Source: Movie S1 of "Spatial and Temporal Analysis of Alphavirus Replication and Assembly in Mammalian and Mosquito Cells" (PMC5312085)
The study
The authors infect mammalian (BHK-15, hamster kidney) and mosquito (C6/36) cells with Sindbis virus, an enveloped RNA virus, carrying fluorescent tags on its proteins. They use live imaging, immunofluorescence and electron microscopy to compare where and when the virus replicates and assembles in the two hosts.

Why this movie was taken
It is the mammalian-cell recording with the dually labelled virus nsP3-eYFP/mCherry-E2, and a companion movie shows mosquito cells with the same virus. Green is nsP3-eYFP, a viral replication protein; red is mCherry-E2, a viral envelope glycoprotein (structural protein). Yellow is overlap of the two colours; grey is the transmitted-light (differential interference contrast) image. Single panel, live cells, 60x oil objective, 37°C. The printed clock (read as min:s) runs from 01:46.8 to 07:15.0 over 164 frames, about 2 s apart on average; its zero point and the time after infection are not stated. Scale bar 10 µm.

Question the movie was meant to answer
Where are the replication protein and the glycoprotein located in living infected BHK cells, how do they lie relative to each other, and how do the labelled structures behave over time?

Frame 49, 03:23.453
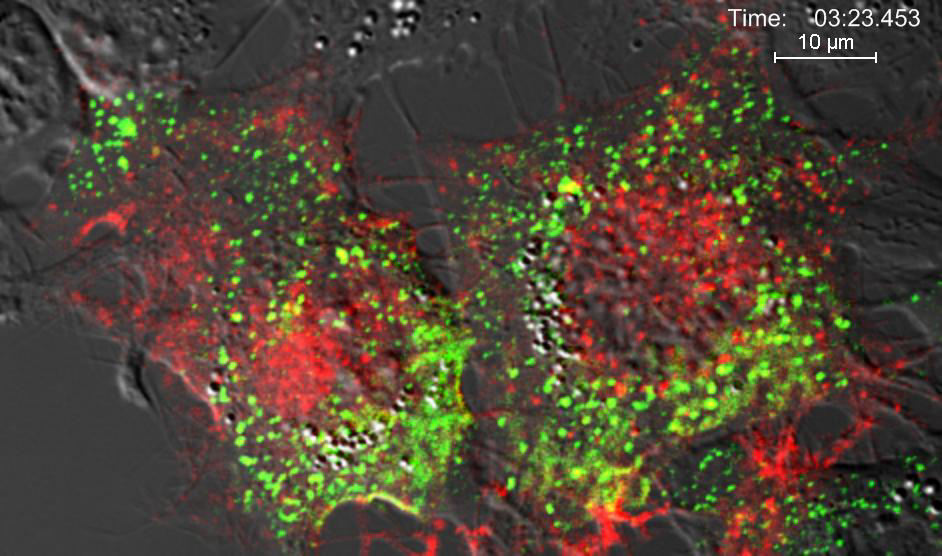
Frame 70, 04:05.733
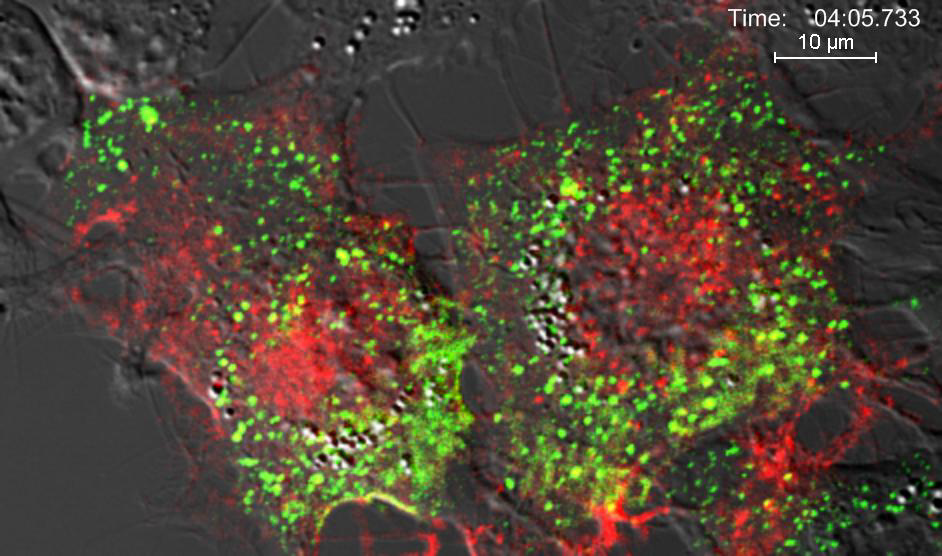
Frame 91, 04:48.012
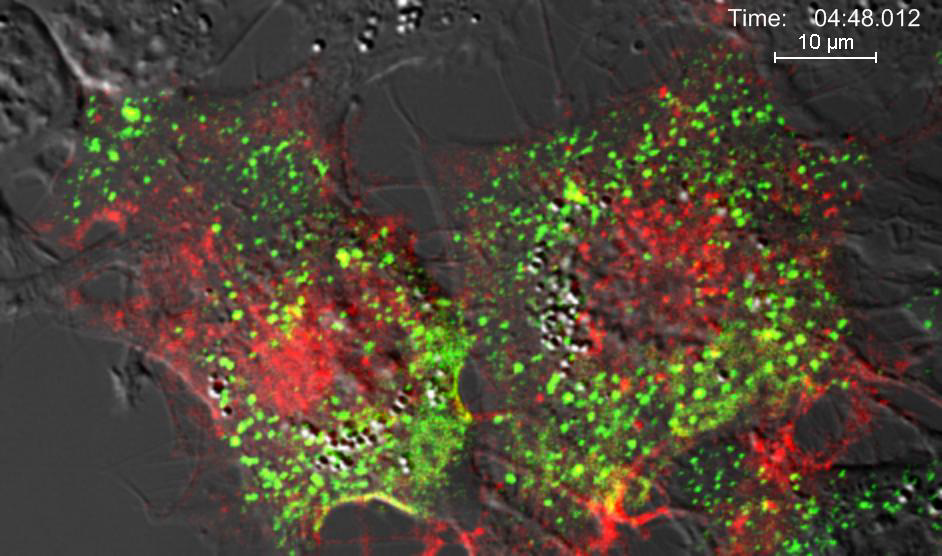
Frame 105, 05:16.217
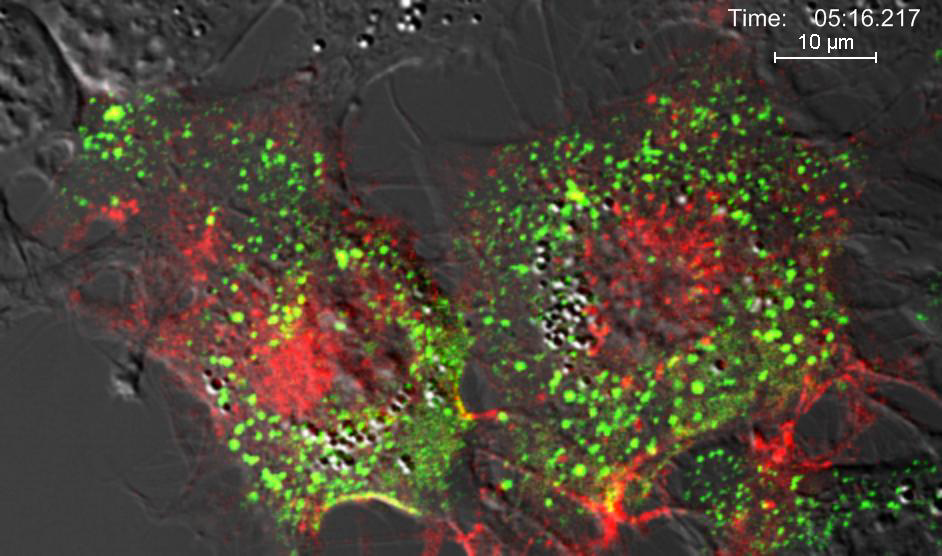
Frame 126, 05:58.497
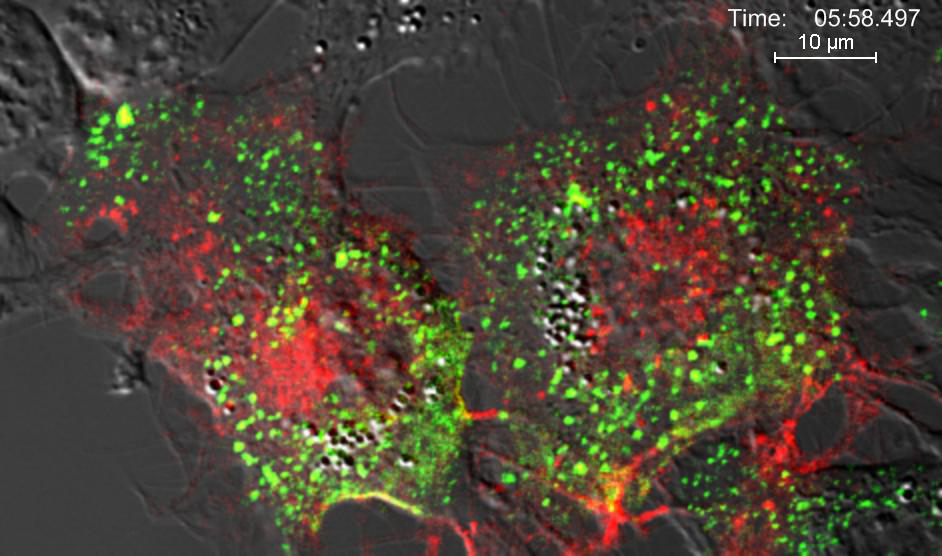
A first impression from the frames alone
An E2-rich process about 3 µm long brightens strongly without lengthening and ends at an nsP3 body that comes to overlap with E2. Seen: the process is absent or faint before frame 49, distinct by frame 84, and bright with a bulbous far end by frames 126–164, at constant length. Other E2-rich margins show no equal gain. Inference: E2 may be delivered or trapped in a small cell–cell connection with nsP3 at its far end, or the process may slowly come into focus. It strengthens while the E2 fibres in the gap under the left cell fade, so it may be suspended at a different height, which would make an adherent retraction fibre less likely. Whether the far nsP3 body belongs to the right cell or to the process tip is unresolved.

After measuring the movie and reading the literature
A brightening cell bridge, probably drifting into focus
A short thread coated with viral envelope protein between two infected cells seems to light up over five minutes, but the rest of the picture changes focal level at the same time, so the thread more likely came into view than filled with protein, although this could not be tested directly.

Whether this thread filled with envelope protein or merely came into view cannot be settled from one focal plane: the test that would decide, a z-stack, does not exist for this movie. What follows concerns one process in one movie.

A line about 3 µm long runs from the left infected cell towards the right one. Its red E2 crest rises from 16-27 to 216 display units without lengthening, partly clipped at the end. It is faintly present earlier, at frames 20 and 40. It is not alone: 45 other regions gain and 62 lose strongly, and 14 of the 45 rise at least four-fold.

The main evidence for focal drift is timing. The largest step in the movie is centred on frame 47 in all 4 tests (two colours, two halves of the image, process left out), just as the process appears. Streaked nsP3 sheets blur away and round bodies and margins become clear. After slow trends are removed, the process still matches red change in the far left half (r 0.67; 0 of 148 shifted comparisons reach it) and less strongly in the right half (r 0.48; 4 of 148), at zero lag. Local delivery of E2 has no reason to follow distant parts of the field.

Several measurements go the other way. Of the other changing regions, 28 of 107 do not follow the field, and the gaining ones follow it weakly (median r 0.29). The process reaches half its rise at frame 105, later than the field at 75-81, though still within the range of other gaining regions. It fills unevenly, base first, then the far half, then the middle. The neighbouring cell margin barely gains. Transmitted-light correlations are mixed (0.55, 0.15, -0.26). A sloping or bowed process rising into the section would do all this, but so might some real gain of E2. No train of particles is seen along the line.

The nsP3 body at the far end was there beforehand. It reaches the line at the step and overlaps strongly with red only after frame 140, partly by shifting about 0.5 µm. Which cell owns it is unresolved.

In 1 of 3 other movies, the mosquito-cell one, a bridge and unrelated edges dim and recover together (bridge 113, 65, 139; distant edge 124, 75, 165); filopodia in Movie 3 look unchanged.

The paper describes E2 and budding at filopodial extensions, not this event, and its still predates it. E2-bearing cell contacts are known. I judge the brightening mainly a focus effect, about three in four.

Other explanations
(1) True E2 delivery to or trapping in the process (about 0.12 as the main cause). For: more than five-fold integrated rise, late ramp after frame 95, uneven fill along the line, and E2 on filopodia is known. Against: step and bumps shared with the field at zero lag; 14 of 45 other gaining regions rise as much. The red kymograph shows no clear train of particles travelling along the line; one brief streak beyond its far end at about frames 110-113. At 2 s per frame, fast or dim particles would be missed. (2) The process itself tilts or moves vertically as cells contract (about 0.10); it may add to drift. For: base and body shift 0.3-0.9 µm, lag and uneven fill. Against as sole cause: the sudden step in both cells. (3) Two cell edges seen end-on (about 0.03): a DIC ridge continues from the line across the right cell. (4) Global display rescaling or bleaching: not supported; mean red falls from 78.6 to 74.3 and blue is constant. The far body is probably a right-cell vesicle overlapping by chance, since it moves partly independently; ownership is unresolved.

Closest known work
Nearest, opened in passages: PMC5158078. Alphavirus structural proteins induce stable, E2-bearing extensions (>10 µm, actin and tubulin, little substrate contact, closed ended) from infected to neighbouring cells, preferring cells without viral proteins. Same: E2-rich process meeting a neighbour. Differs: about 3 µm here, both cells infected, and a timed rise in E2. What would be left as new is only that timed rise and the nsP3 body at its end, and the rise is probably focal. PMC4690852 (opened, passages): mCherry-E2 Sindbis in BHK, budding at filopodial extensions and single particles moving between cells; differs: particles rather than steady filling of one process. PMC11796390 (opened, passages): viral determinants of long extensions; nsPs not essential. PMC5850396 and PMC8399458: not opened, titles and abstracts only. Searches in checks gave no title or abstract describing E2 filling of a short bridge ending at an nsP3 body.

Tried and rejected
Lateral drift: whole-frame shift about 2 px or less; regional estimates noisy. Repeated or spliced frames: no near-zero differences. eYFP bleed-through: R/G flat. Global rescaling: mean levels nearly constant. Width as a focus test: FWHM 8-12 px on the faint early line, 6-8 px later; early fits too weak to rely on. Red channel view mixed in DIC and its crop missed the process; R-B used instead. Regional gains and losses also occur in all other movies from moving vesicles and edges, including the field-stable Movie 3 (19 gains, 12 losses), so their count alone does not prove focus change. Particle tracking was limited to the kymograph.

